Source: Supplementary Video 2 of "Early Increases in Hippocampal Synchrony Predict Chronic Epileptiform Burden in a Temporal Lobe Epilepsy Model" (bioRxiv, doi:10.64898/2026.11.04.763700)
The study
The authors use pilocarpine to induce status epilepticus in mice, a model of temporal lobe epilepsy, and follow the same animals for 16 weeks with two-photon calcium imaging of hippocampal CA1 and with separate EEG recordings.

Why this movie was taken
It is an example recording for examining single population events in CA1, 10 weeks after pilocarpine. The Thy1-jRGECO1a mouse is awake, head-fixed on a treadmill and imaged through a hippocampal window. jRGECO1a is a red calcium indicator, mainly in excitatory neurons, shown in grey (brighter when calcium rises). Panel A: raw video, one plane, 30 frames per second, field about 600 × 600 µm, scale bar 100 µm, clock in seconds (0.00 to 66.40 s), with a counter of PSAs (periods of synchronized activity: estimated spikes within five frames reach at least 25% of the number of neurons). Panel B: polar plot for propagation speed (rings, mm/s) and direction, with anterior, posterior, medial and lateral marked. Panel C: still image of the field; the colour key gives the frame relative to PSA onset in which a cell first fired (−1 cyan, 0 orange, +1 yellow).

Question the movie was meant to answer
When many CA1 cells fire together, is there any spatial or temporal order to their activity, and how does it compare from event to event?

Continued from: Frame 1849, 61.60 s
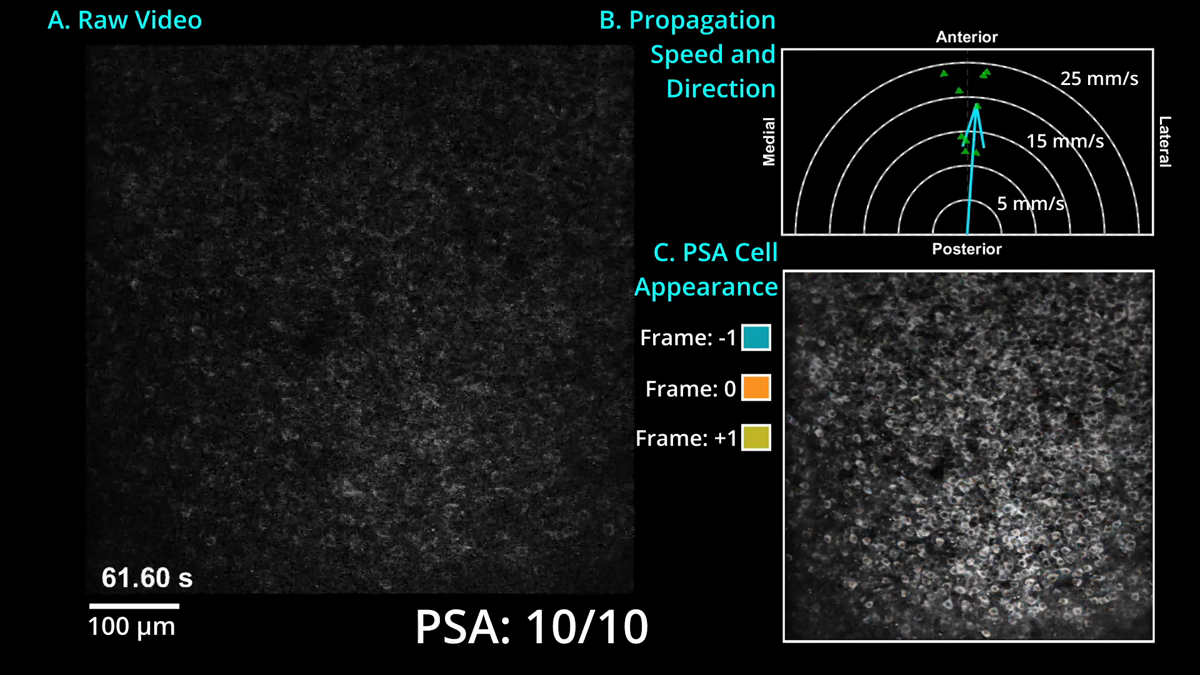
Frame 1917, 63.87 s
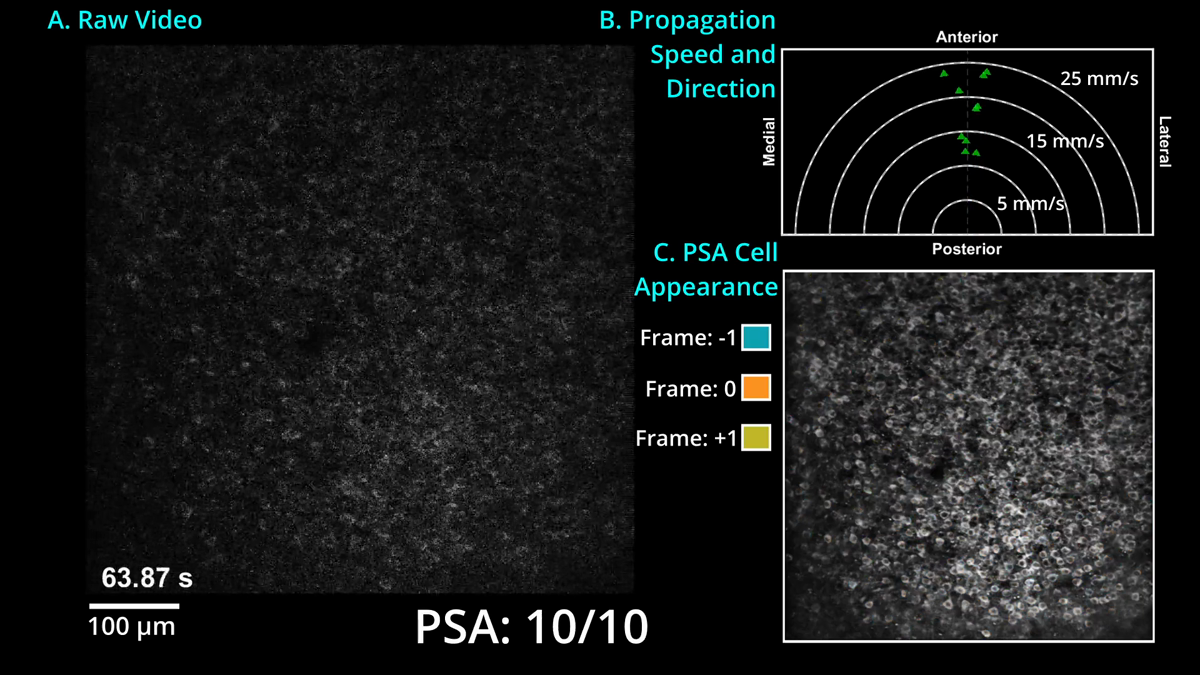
The CA1 network completes its tenth population event and returns to quiet. jRGECO1a is bright in somata throughout the field at 61.73 s, has lost most of that signal by 62.00 s and is near baseline by 63.07 s, so this discharge also ends itself quickly.

Recruitment closely resembles the ninth event, with the boundary farther back: early cells are scattered, the middle group packs the posterior third, and late cells fill roughly the anterior two-thirds. Yet a small cluster at the anterior edge joins the middle group while its neighbours fire late. Scan timing cannot easily explain that; these cells may share stronger input or higher excitability.

Two nearly overlapping marks confirm that the ninth and tenth fits are alike. All ten events point close to anterior, but their speeds average about 18 mm/s, the value expected from one frame of scan delay across this field. Unless that delay was corrected, the repeated sweep could still be a near-simultaneous volley from CA3 or entorhinal cortex.

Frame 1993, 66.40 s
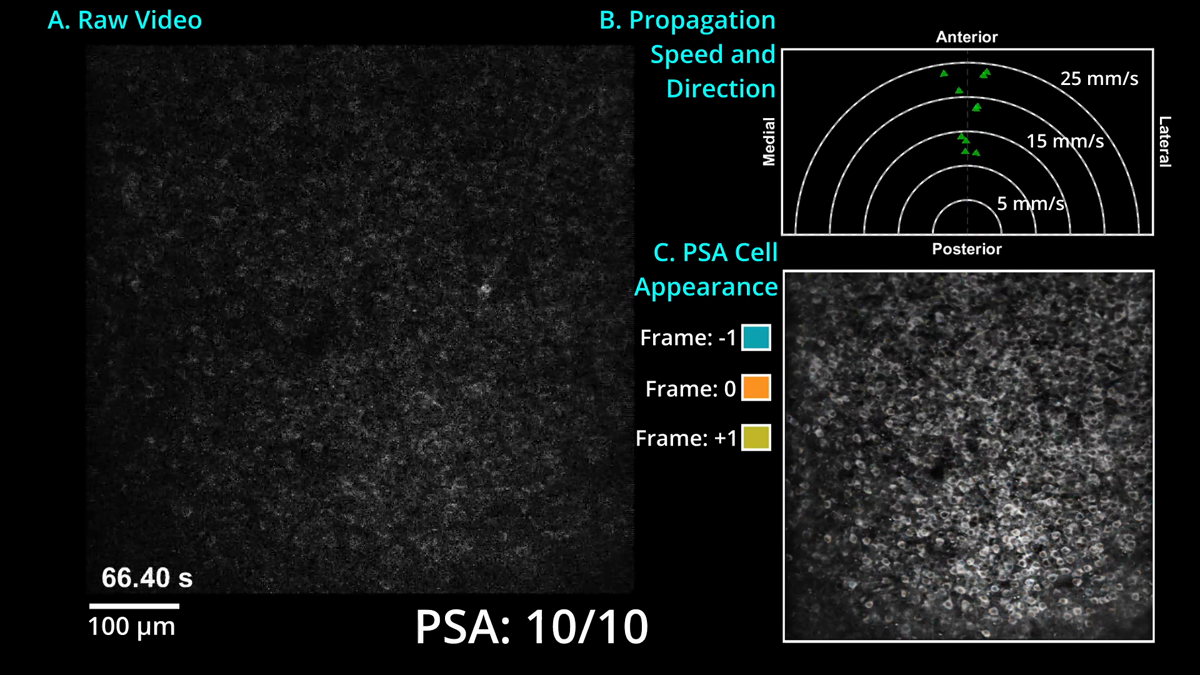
The CA1 network ends the recording in its sparse state, with no eleventh population event. No soma stands out strongly for about 2 s. A lateral soma just behind the middle of the field is brighter at 65.60 s and has faded by 66.00 s, and at 66.40 s a pyramidal cell roughly 100 µm anterior to it carries clearly raised calcium. Its neighbours stay dim, so this is probably an isolated response to its own input, although the movie stops too soon to show what follows.

About 4.8 s have passed since the tenth event began, so the run of 3–4 s gaps did not continue, and chance triggering is enough to explain the spacing seen here.

Across ten events, this epileptic CA1 alternates between sparse firing, partly in a recurring set of cells, and brief mass recruitment over about 100 ms. The average order repeats toward anterior, but cells overlap widely. A shared volley from outside the layer, with uneven cell excitability, fits this, while true propagation remains unproven here.

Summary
CA1 pyramidal cells in this epileptic mouse alternate between sparse firing and brief mass discharges. Ten population events begin near 4.7, 10.4, 18.2, 23.0, 30.2, 37.7, 43.6, 54.1, 57.5 and 61.6 s, so gaps range from about 3.4 to 10.5 s. In each, jRGECO1a rises across the field within about 0.1 s, then roughly halves every 0.13–0.2 s, about as fast as the indicator itself decays in other work (PMC6181368), so the firing was brief.

Between events most somata stay near baseline, but a recurring set of at least six scattered cells brightens together, for example at 16–17.5, 28.9–29.6, 46.0–46.5 and 53.5–53.9 s.

No sustained build-up across the layer precedes the events. CA1 has few recurrent excitatory connections in other work, so a shared volley is the likeliest trigger, from CA3 or from entorhinal cortex, whose direct input is strengthened in epileptic rats of a related model (PMC11276980). Feedback inhibition and potassium currents probably end each discharge. None of these is visible. In the study's companion recordings of one field, no comparable flash occurs in 80 s at baseline, whereas strong flashes recur at 3 days and 7 weeks after pilocarpine. Those clips support a link to epilepsy, but flashes are also absent from the 6- and 13-week clips.

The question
Partly answered. Cells are recruited over about three frames (100 ms). Early cells are scattered, often denser posteriorly; later cells are usually anterior. Calcium itself shows the posterior lead at 18.27, 23.07 and 54.13 s, when anterior somata are at or near baseline. Replayed maps agree for events 1–4, 6 and 8–10; event 7 is compressed. Event 5's map is intermingled, but its counter lags the calcium rise by about a quarter of a second, while its calcium shows the usual order. All ten fits point near anterior, at about 12–24 mm/s, so direction repeats better than speed.

Whether activity truly travels remains open: crossing takes about one or two frames, and uncorrected line scanning could mimic the sweep if lines run anterior to posterior. Scanning cannot easily explain neighbours firing frames apart. The same cells lead only slightly more often than chance: leaving out event 5, 41 of 463 tracked cells are early in four or more of nine events, against about 32 (24–40) expected for their positions.

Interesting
1. A small set of cells is co-active again and again without igniting the layer. Their quiet-period signals correlate at about 0.6 on average, against at most 0.11 when shifted in time, with no visible movement of the field. They may share an input, form an assembly, follow running, or include interneurons. They are active shortly before some events, notably at 53.5–53.9 s, but overall no more than chance. High confidence in the co-activity, low in its cause; track running, identify the cells, and silence or drive them selectively.

2. Recovery does not alone set timing or strength. CA1 rejoins en masse after 3.4 s, yet once waits 10.5 s. The ninth event, after the shortest gap, is clearly the weakest, with a similar number of cells, so probably fewer spikes each; but the eighth, after the longest gap, is second weakest. Moderate confidence. Compare amplitude with preceding gap over hours, and track running and pupil size.

3. Some cells break the local order. Anterior cells lead neighbours in the sixth event, and an anterior cluster fires before its neighbours in the tenth. They may receive stronger input or be more excitable. Moderate confidence in the mismatch, low in the cause, because leading barely repeats; use faster imaging with known line timing, then patch those cells.

